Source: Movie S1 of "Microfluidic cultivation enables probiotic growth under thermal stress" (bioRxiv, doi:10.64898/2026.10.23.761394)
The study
The authors culture Lacticaseibacillus rhamnosus in a PDMS chip with four round microchambers (S1 to S4, 180 µL each) connected in series, each over its own heater. Cells are loaded into S1 only; a pump supplies medium, and 90% of each chamber's effluent is discarded and replaced with fresh medium before the next chamber. Thermal landscapes tested: all 37 °C, all 49 °C, 37 °C then 49 °C, a 37–49 °C gradient, and alternating 37/49 °C.

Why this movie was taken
It follows the whole chip by ordinary camera, without fluorescent markers. Biomass is whitish, so chamber brightness serves as the growth readout. The printed clock runs from Day 1, 00:00 to Day 7, 00:00; the methods give one image every 15 min, or every 24 h for experiments longer than 2 days. The caption is only "Movie S1", so the thermal landscape is not known, and neither chamber numbers nor flow direction are labelled. The red lettering is not part of the experiment. No scale bar.

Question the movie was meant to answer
Does visible biomass appear in each of the connected chambers, and if so when and how does it change over time?

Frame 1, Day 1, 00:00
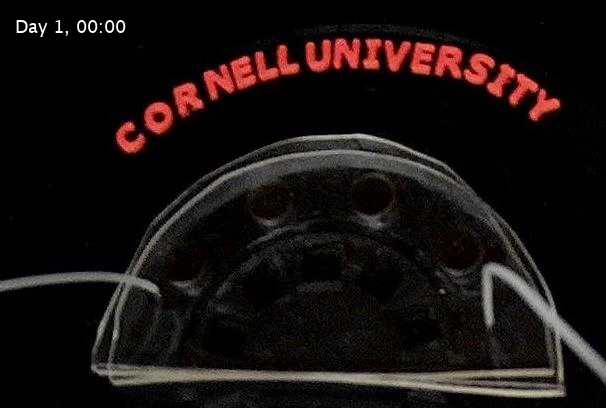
The system is a chain of four small bacterial habitats, where *Lacticaseibacillus rhamnosus* must grow, survive and be carried from one to the next. This rod-shaped lactic acid bacterium ferments sugar mainly to lactate, so a dense population acidifies its own medium. It has no flagella, so cells loaded into S1 should reach the later chambers mainly by flow. Discarding 90% of the effluent between chambers thins out the migrants but also dilutes acid and restores nutrients. Each arriving population must therefore multiply, or stick to surfaces, faster than it is washed out.

Temperature adds a second filter. In other work, strain GG in a rice drink doubled about every 55 minutes at 37 °C, still grew well at 44 °C, and had a fitted upper limit of 49.7 °C (PMC13153081). A 49 °C chamber therefore lies at about the edge of growth, where proteins and membranes are damaged and chaperones are induced. Which landscape these cells face is unknown here. The experiment asks whether biomass establishes in each chamber, and when.

At Day 1, 00:00, no chamber holds visible biomass: all four round chambers along the arc are dark inside, and the pale crescents below them are probably wall reflections. The inoculum in S1 must be too sparse to scatter much light, since cultures typically look cloudy only around 10⁷ cells per mL or more. Darkness therefore does not prove a chamber is cell-free, and it does not reveal which one is S1.

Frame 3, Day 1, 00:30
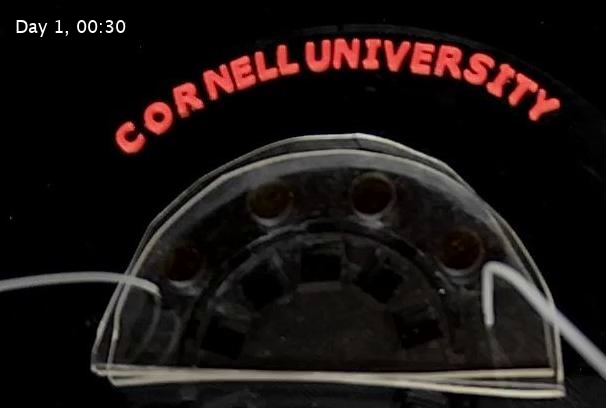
The bacteria have not yet built visible biomass in any chamber: all four interiors stay as dark at 00:30 as at the start. The chamber rims stand out better, but the whole scene became less noisy at the same time, so this is a camera effect rather than growth.

Half an hour is too short to expect otherwise. In rich medium near 37 °C, *L. rhamnosus* typically needs about one to two hours per doubling, and freshly transferred cells often pause first in a lag phase, making ribosomes, transporters and glycolytic enzymes suited to the new medium. The cells in S1 have therefore probably divided once at most, and a sparse population that merely doubles still scatters too little light to be seen. Lag, slow growth and heat-inhibited growth would all look the same at this point, so the darkness cannot yet tell a 37 °C chamber from a 49 °C one.

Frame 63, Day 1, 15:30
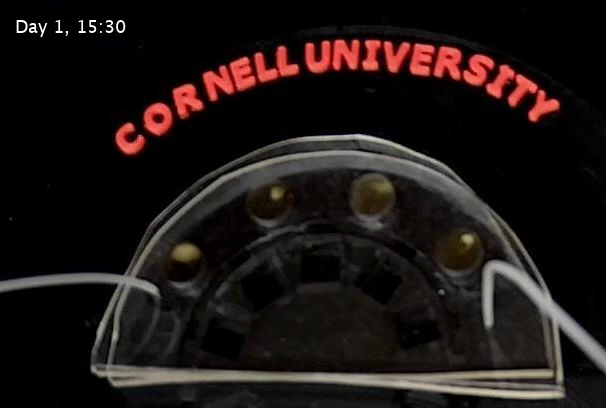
The bacteria have grown dense enough to see in all four chambers, so cells have reached and colonised the whole chain within 15.5 hours. Chambers stay dark through about 08:00. Faint patches appear in one end chamber and in the third counting from it between about 09:30 and 10:30. Haze and a first clump show in the far end chamber by 13:45, and a clump shows in the second by about 14:00. In the first chamber the patch doubles its brightness roughly every 1 to 1.3 hours from 10:30 to 15:30. That is close to the growth of strain GG at 37 to 44 °C in other work (PMC13153081), so this chamber is probably well below 49 °C.

Only the first chamber's patch stays put by the outer wall. In the other three, bright clumps change place or shape between images 15 minutes apart: the fourth's clump crosses to the inner side and back between 13:45 and 15:30. These are probably loose aggregates stirred by the flow, not yet anchored. The third chamber is hazy throughout and the fourth more faintly, so suspended cells accumulate there while the first chamber's open space stays dark.

The order does not run straight down the chain, so local growth or retention probably matters as well as arrival time. Alternating temperatures could favour every other chamber, but uneven seeding could too. Some biomass in the later chambers may be imported.

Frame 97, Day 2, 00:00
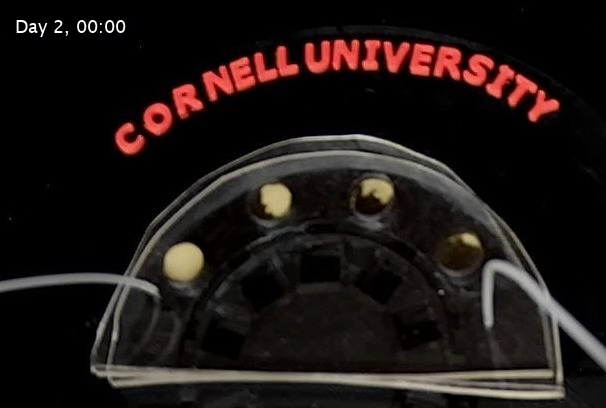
The bacteria are turning small footholds into dense masses, now ranked along the chain. The first chamber's mass spreads inward from the outer wall until it fills the chamber by Day 2, 00:00. The second chamber's clump expands and merges through lobes until about 21:15, then slows. Division at a medium-fed edge would produce such a front, but captured drifting cells could also extend it. Inside the mass, lactate and nutrient depletion probably slow division.

The third chamber reorganises instead: its haze breaks into opaque patches around 21:15 to 22:30, and the space between them turns dark. Suspended cells have probably aggregated or settled, perhaps through surface adhesins or acid-altered cell surfaces, while washout removed the rest. The fourth chamber keeps only a modest patch and also loses haze.

This decline from first to fourth weakens the earlier alternating-temperature idea. It fits S1 at the full end with delayed seeding downstream, or heat rising along the chain, though covered area is not cell number.

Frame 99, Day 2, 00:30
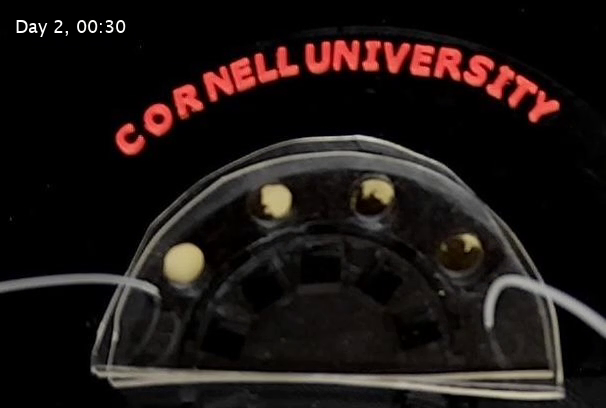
The loose biomass in the fourth chamber is being rearranged faster than the bacteria could grow. Its smooth, diffuse patch is almost unchanged at 00:15, but by 00:30 it has become a sharp-edged, lobed mass with a small separate clump beside it, and the haze around it has thinned slightly. A doubling typically takes an hour or more, so division cannot explain a change within 15 minutes. Cells were more likely shifted, packed together or flushed away.

The tubing next to this chamber changes position in the same 15 minutes, so a pulse of flow or a pressure change during handling is one possible cause. It is not required, because small clumps also came and went in this chamber at 22:30 and 23:30 while the tubing was still. Ordinary flow moving loose aggregates could do the same, and spontaneous clumping, as proposed for the third chamber, remains possible. What stays near the outer wall is probably the more cohesive or better attached fraction.

The first three chambers hold their biomass almost unchanged, so any disturbance was local or too weak to move dense masses. The reshaping therefore says little about temperature.

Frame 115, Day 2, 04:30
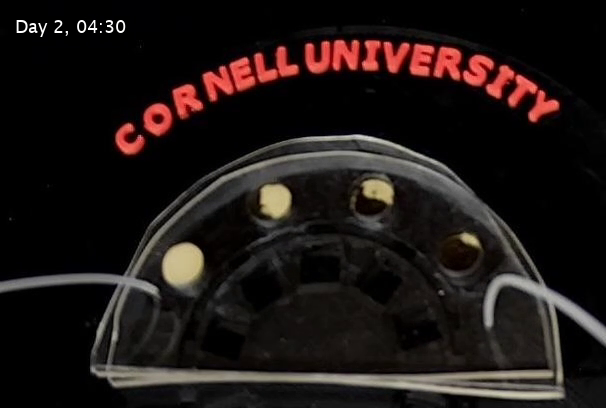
The bacteria upstream are still slowly gaining ground while the fourth chamber loses its suspended cells. Between 00:30 and 04:30 the second chamber's bright mass grows from roughly 58% to 65% of the chamber, the third's from about 32% to 36%, and the full first chamber becomes visibly paler, so its cells are packing more densely. Four hours could allow several doublings, so this is much slower than the Day 1 growth. Acid, starvation or heat may slow division, or cell loss may nearly balance it.

The fourth chamber's haze fades almost to the level of an empty chamber, so washout there outpaces growth and supply. A smooth patch stays at its outer wall, and an inward lobe comes and goes beside it: it is seen at 01:15, at 02:45 to 03:00, at 03:45 and at 04:15, and is absent between these times and at 04:30. It keeps returning to nearly the same place on the patch's inner margin. This suggests a fixed spot where loose cells collect and are then released, rather than pieces drifting in at random.

The tubing makes one small shift by 01:30 and is otherwise still, so the handling pulse I suggested earlier is not needed to explain the lobes.

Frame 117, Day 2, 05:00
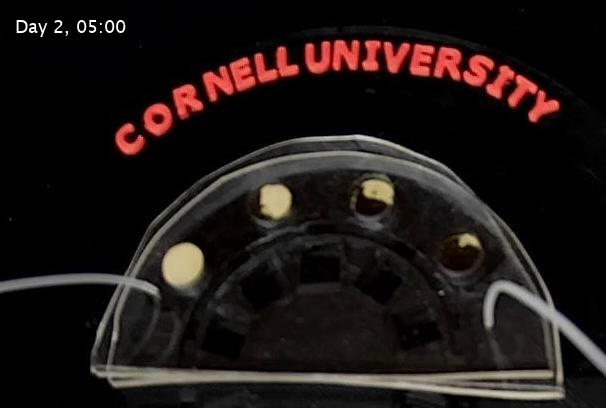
The fourth chamber's bacteria have again pushed a loose lobe inward from the outer-wall patch. The patch is still smooth at 04:45, and the lobe is present by 05:00. As with the earlier lobes, it formed within 15 minutes, too fast for division, so it is probably cells sagging or peeling from the patch, or an aggregate from upstream catching on it. The repeats suggest a small anchored core at the wall with a weakly held margin.

The nearby tubing shifts between 04:30 and 04:45, before the lobe appears. A delayed flow disturbance is therefore possible, but lobes also formed while the tubing was still, so the movement is not required.

The second and third chambers' masses hold their outlines and the first stays full. Half an hour is less than one typical doubling, so this stability says that their biomass is retained, not that growth has stopped.

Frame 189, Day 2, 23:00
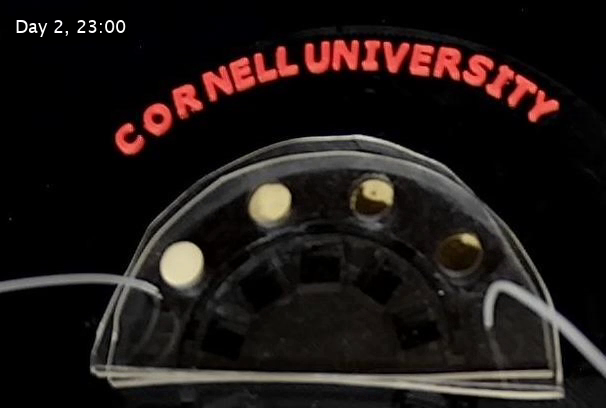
The second chamber's bacteria finally fill their chamber, after a long slow advance that ends in a rapid step. Their mass keeps nearly the same notched edge from 05:00 to 17:00 while creeping from about 66% to 75% of the chamber. Haze appears on the open side from about 18:00, and cover is nearly complete by 23:00. The late fill is smoother and fainter than the older mass, so it is probably suspended or loosely settled cells, multiplying locally or imported from the first chamber. A drop in washout could also let them accumulate.

The first chamber's mass keeps turning paler and brighter while the lettering does not, which suggests denser packing.

The open spaces of the third and fourth chambers, clear since the morning, turn hazy from about 20:00, as the second chamber fills, with the third the hazier by 23:00. The timing suggests that cells spilling from the newly filled second chamber reach both, though growth in all three at once would look similar. The third chamber's mass stays confined to the outer side, with scattered deposits along the rim. The fourth keeps its wall patch, whose inward lobe has returned many times at the same place without adding lasting cover, consistent with weak attachment or heat-limited growth.

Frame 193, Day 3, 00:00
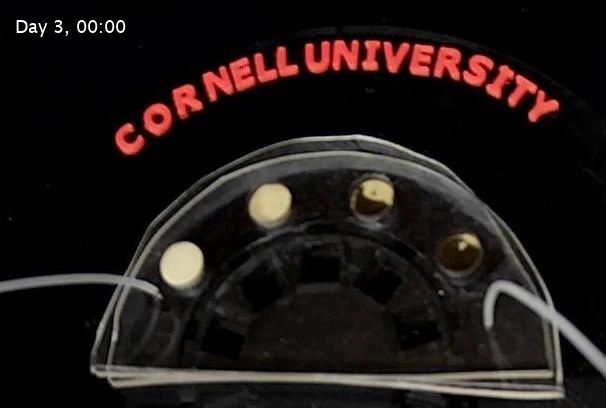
The fourth chamber's bacteria again change by moving rather than multiplying. Their wall patch is smooth at 23:30, bulges slightly by 23:45, and has a small inward lobe by Day 3, 00:00, too quick a change for division. The lobe stands at the same place on the patch margin as the many lobes seen during Day 2. The haze in the open space beside it stays the same, so suspended cells were neither flushed out nor noticeably drawn into the lobe. The tubing stays still, as it did for most earlier lobes. A loosely held clump slumping from the patch, or cells collecting at a fixed eddy or port, could explain it, but one image every 15 minutes cannot separate these.

The second chamber's cells keep the full cover they gained by 23:00, so that fill was not a passing cloud. The first chamber stays full and the third chamber's mass keeps its outline and small pit. An hour is about one doubling at best, so this shows retention upstream, not halted growth.

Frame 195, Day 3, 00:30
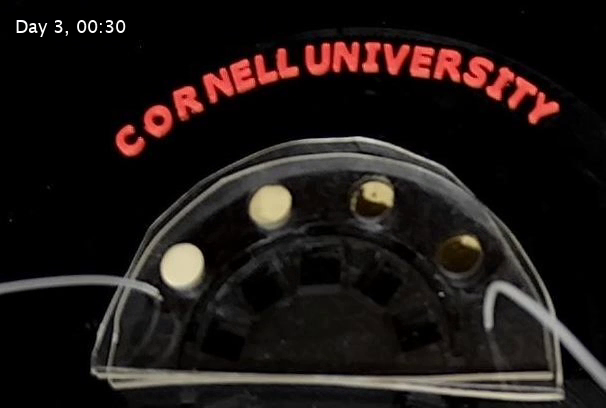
The fourth chamber's bacteria do not keep the inward lobe they had at Day 3, 00:00: it is gone by 00:15, and the outer-wall patch is smooth again and stays so at 00:30. Only a slight bulge was present at 23:45, so the full lobe lasted less than half an hour, far too briefly to be a growing front. The patch gains no clear area as the lobe goes, which fits loose cells that gathered at the margin and then left with the flow. The lobe could also have been drawn back into the patch, or have broken up. A small gas bubble distorting the edge, possible in warm medium, cannot be excluded without a closer view.

The tubing is still while the lobe disappears. It then shifts a little between 00:15 and 00:30, together with the whole view, so the chip was probably handled at that moment, as it was near 00:30 on Day 2. This time no lobe follows and no haze is cleared.

The first and second chambers stay full and the third keeps its outline and pit. Biomass upstream is retained, but half an hour is too short to judge its growth.

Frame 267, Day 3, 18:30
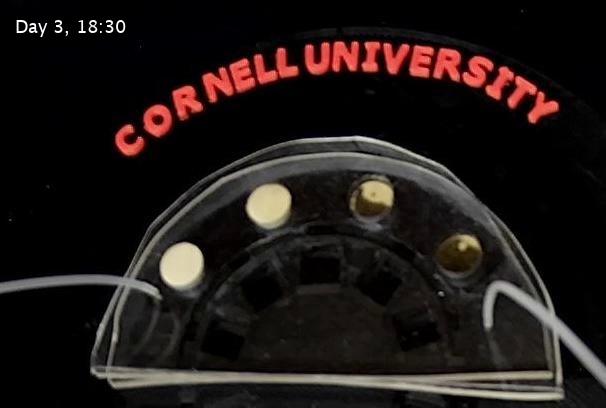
The second chamber's bacteria are turning a thin late cover into a denser layer. It was already full at 00:30 but duller than the first chamber; by 09:30 it is paler and more even, and by 18:30 it approaches the first chamber's brightness. This gradual change over many possible doublings fits local growth and packing, with settling of imported cells a likely contributor. The first chamber looks saturated, so growth and loss there may be balanced, although further thickening could now be hidden.

The third chamber's cells keep their outer-side mass and pit, while scattered rim deposits become a more continuous band, probably through adhesion and slow growth at the wall. Its inner space is no longer clear: haze there more than doubles in brightness by 18:30, so suspended cells are accumulating beside the mass.

The fourth chamber's open space also becomes hazier, though it stays fainter than the third's, and its wall patch gains no lasting ground. At least a dozen clear inward lobes come and go, mostly in a single image each and always at the same place, the latest at 18:30. Suspended cells seem to accumulate more readily than attached ones. Weak retention or heat stress could explain this, and the graded pattern along the chain persists.

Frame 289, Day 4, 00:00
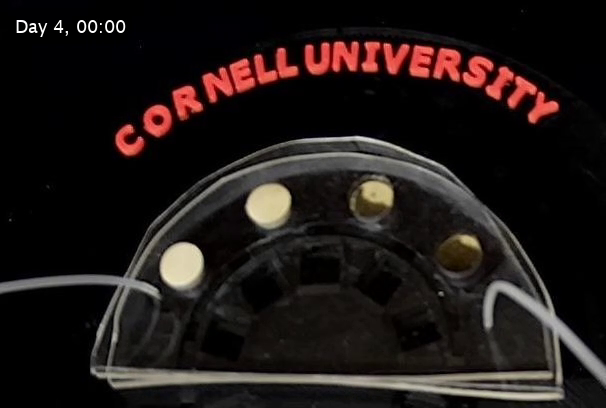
The bacteria hold a nearly steady distribution along the chain, except that suspended cells keep building up in the third chamber. From 18:30 to Day 4, 00:00 the first two chambers stay full, and the third keeps its outer-side mass, pit and rim band with little change at the edge, while the haze in its inner space brightens by roughly a quarter. In 5.5 hours, freely growing cells could double several times, so even this rise is slow. Acid, nutrient shortage or heat probably limits division, or flow removes cells from the third chamber nearly as fast as they appear. In the full chambers, further packing could go unseen.

The fourth chamber's inward lobe is gone by 18:45, returns briefly at 19:00 and is gone again by 19:30, after which the outer-wall patch stays largely smooth, without lasting gain. This again fits loosely held cells that leave or collapse back. Its haze stays about level, so suspended cells are supplied or divide there about as fast as they wash out.

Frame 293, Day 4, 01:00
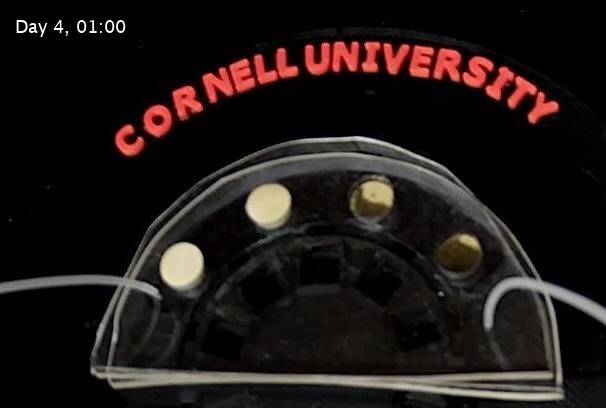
The bacteria keep the same distribution along the chain, and the fourth chamber's attached population again shows no lasting gain. A small lobe extends inward from its outer-wall patch at 00:30 and is gone by 00:45, when the edge is smooth again. Division cannot make or remove such a lobe within 15 minutes, so loosely bound cells were probably displaced and then flushed out or settled back.

The nearby tubing shifts between 00:15 and 00:30, just as the lobe appears. A brief handling or flow pulse is therefore a good candidate this time, although similar lobes also formed while the tubing was still. The patch's survival suggests an anchored core beneath a weak margin, and the persisting haze shows that the disturbance did not clear the suspended cells.

The first two chambers stay full and the third keeps its outer-side mass, pit and rim band. Their biomass is retained, but an hour is too short to judge its growth.

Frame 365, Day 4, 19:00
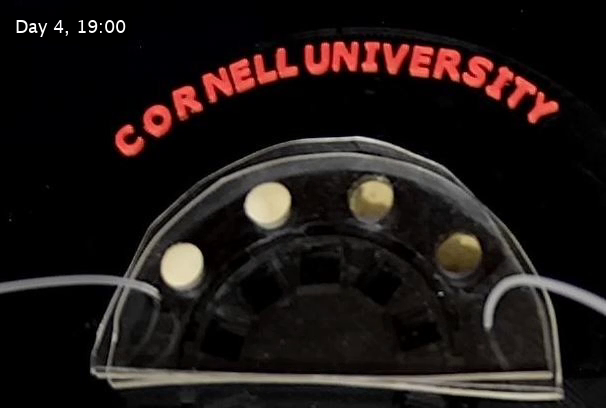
The bacteria in the last two chambers are building up in suspension, in parallel rather than one after the other. Between 01:00 and 19:00 the haze in the third chamber's inner space roughly doubles in brightness, and the fourth's does too, with no levelling off. The third stays the hazier of the two throughout. Its mass keeps a softened edge, and its pit grows faint as the surroundings catch up. The fourth's outer-wall patch gains little area; its inward lobe keeps returning briefly to the same place, for example at 07:00, gone by 07:15.

Eighteen hours allows many doublings, so this slow rise suggests growth only slightly ahead of washout. Small rises and dips in the fourth chamber's haze follow those in the third by about 30 to 45 minutes, which suggests that medium and cells pass from the third to the fourth. With 90% of the effluent replaced between them, drifting cells alone should leave the fourth about tenfold thinner, yet its haze is roughly half to three quarters as bright. That favours local growth or retention there as well. If the fourth chamber is heated, its conditions probably still permit some growth.

The first two chambers stay full, so further thickening could go unseen.

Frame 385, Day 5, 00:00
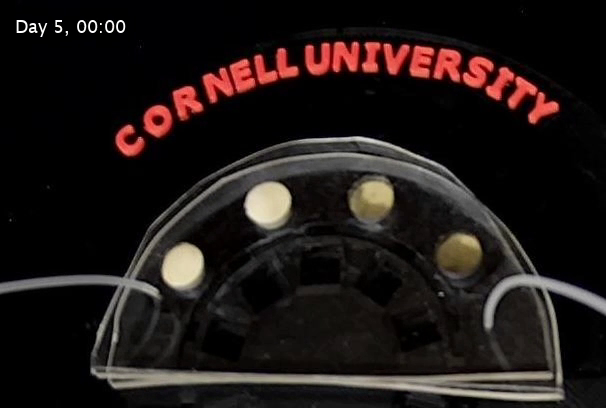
The bacteria in suspension keep increasing in both of the last two chambers. The third chamber's haze is brighter by Day 5, 00:00, so its outer-side mass stands out less, although its edge can still be seen. The fourth chamber's haze brightens by a larger fraction, about a quarter. Both changes are gradual, as expected if suspended cells divide locally somewhat faster than flow removes them. Cells shed from the third chamber's mass or carried downstream could add to this.

The fourth chamber's outer-wall patch gains no clear area. A lobe still appears on its inner margin at 20:00, 20:30 and 22:30, but fainter against the thicker haze, so the patch's weak margin has not yet settled. A small dark spot at the inner edge stays clear of cells, probably where flow sweeps them away.

The first two chambers stay full, which shows stable retention but cannot reveal whether their cells are still dividing. The third chamber remains the brighter of the last two, so the graded pattern along the chain persists.

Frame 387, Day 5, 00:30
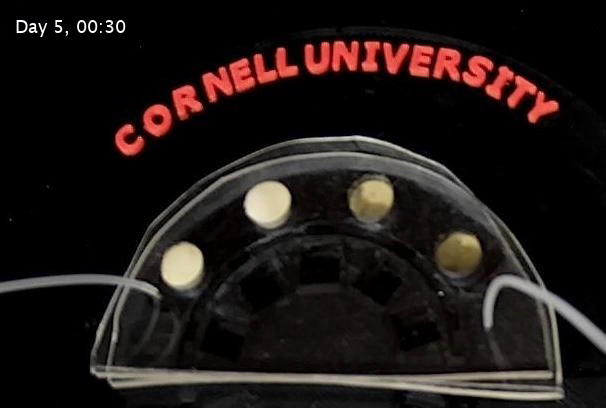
The bacteria keep their distribution along the chain through a likely handling disturbance. The tubing beside the fourth chamber shifts between 00:15 and 00:30, yet that chamber's haze is not cleared and no distinct inward lobe appears from its outer-wall patch. Any slight evening of brightness there is too small to call redistribution. At the similar shift on Day 4 a lobe appeared within the same 15 minutes, so tubing movement does not reliably dislodge cells. The patch margin may now hold together better, or this pulse may have been weaker.

Shifts close to 00:30 on Days 2, 3, 4 and 5 suggest a daily routine, perhaps sampling or a medium change, though the movie does not show one.

The first two chambers stay full, and the third keeps its mass within the haze. Half an hour is less than a typical doubling, so this shows retention and says little about growth or heat.

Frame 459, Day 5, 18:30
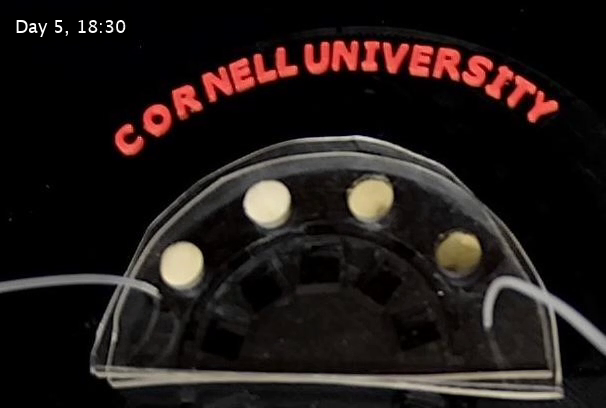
The third chamber's bacteria now nearly fill their chamber, and the change comes as a sudden jump. Their outer-side mass keeps its edge against the inner haze through 12:45; by 13:00 cover has spread across most of the inner space, with a smaller step at 13:45. Division cannot do this in 15 minutes, so cells already present were probably resuspended or slumped from the mass, or arrived from the second chamber.

The neighbours change in sequence. The second chamber brightens slightly by 12:45, the third fills by 13:00, and the fourth's haze brightens from 13:15 to 14:30 before easing back part of the way by 18:30. The first chamber dims slightly at 13:45, while the lettering and tubing do not change. A pulse of dislodged cells passing down the chain would explain this order and supports flow from the first chamber toward the fourth, though its trigger is not visible.

The new cover persists at 18:30, so it was retained. A dark notch on the third chamber's inner side facing the fourth remains, and a dark spot remains at the fourth's inner edge, probably where flow keeps sweeping cells away. The second chamber also filled late, on Day 2, so dense cover has appeared in order along the chain. Delayed colonisation or progressively warmer chambers would both fit. The first two stay full.

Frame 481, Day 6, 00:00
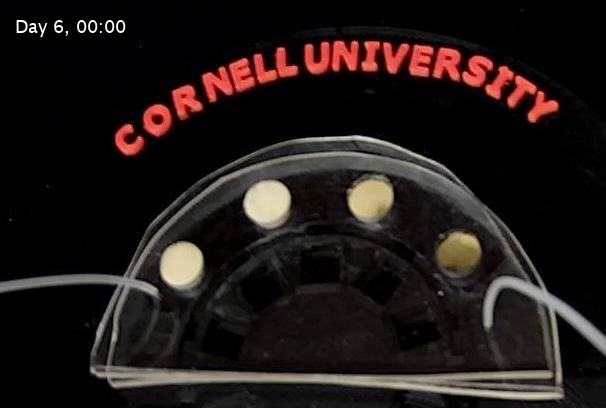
The third chamber's bacteria keep nearly all the ground they gained in the afternoon jump, so that fill was lasting cover rather than a passing cloud. Its dark notch facing the fourth chamber persists through Day 6, 00:00. In 5.5 hours unhindered cells could double several times, so a gap that stays open suggests that flow there removes cells about as fast as they divide or settle. Poor adhesion at that spot could do the same.

The fourth chamber's haze also holds steady, and the dark spot at its inner edge is as distinct at 00:00 as at 18:30. It keeps most of what it gained when the third filled, so the cells that arrived or grew then are being replaced about as fast as they wash out. This population remains thinner than the third's and makes no comparable jump to dense cover, which fits slower growth, weaker retention or later establishment at this end.

The first two chambers stay full, with no visible collapse of their dense populations.

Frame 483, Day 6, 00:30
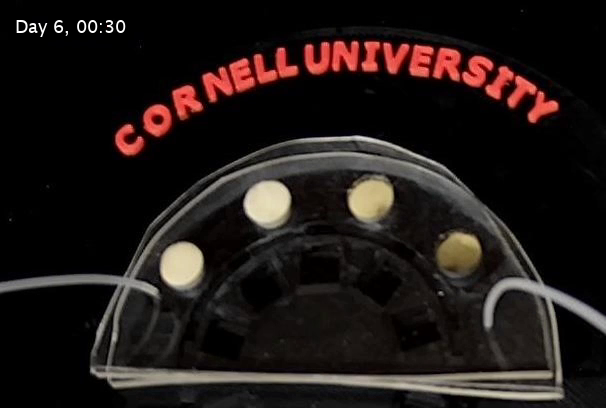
The bacteria again hold their places through a probable handling disturbance. The tubing beside the fourth chamber shifts between 00:15 and 00:30, yet the cells there are neither flushed out nor gathered into a new lobe. The haze stays as it was, and the small dark spot at the chamber's inner edge persists. As on Day 5, the population tolerates this movement, which suggests denser or more cohesive biomass than on Days 2 and 4. The tubing also moves only about a third as far as on Day 4, so a weaker pulse would fit too.

A fifth shift close to 00:30, one on each day since Day 2, strengthens my guess of a daily routine, though its purpose is not shown.

The third chamber's cells also keep their cover and their notch, and the first two chambers stay full. Half an hour is less than a typical doubling, so this shows retention and cannot tell growing cells from heat-arrested or starved ones.

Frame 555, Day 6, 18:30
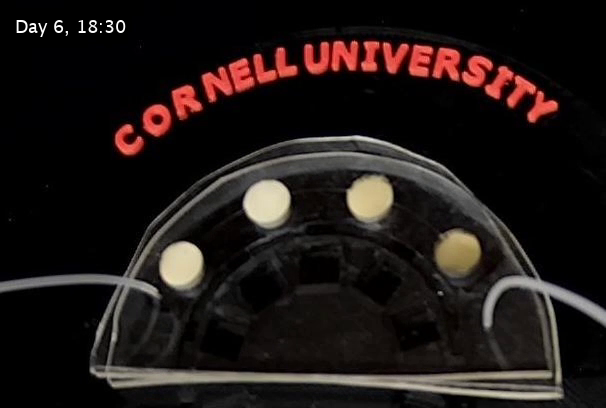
The bacteria now cover all four chambers, and much of the fourth's gain comes in about an hour. Its haze brightens slowly from about 08:30, then quickly between 10:00 and 11:00, when the dark spot at its inner edge largely fills. It thickens slowly again until 18:30. The third chamber's notch closes at the start of that hour, by 10:15, so the two changes are probably linked. A release of cells or a change in flow that fills the notch could also send cells into the fourth chamber, as on Day 5. The slower rises before and after fit local division outpacing washout, helped by settling.

Unlike the rise on Day 5, this one does not ease back, so the fourth chamber now retains what it gains. The delay I noted at Day 6, 00:00 therefore looks like later establishment rather than a fixed ceiling. If this chamber is heated, either its cells still multiply or import is enough to fill it.

The first two chambers stay full. The last two remain duller, suggesting thinner biomass, so the gradient along the chain persists in density even though it has largely gone in covered area.

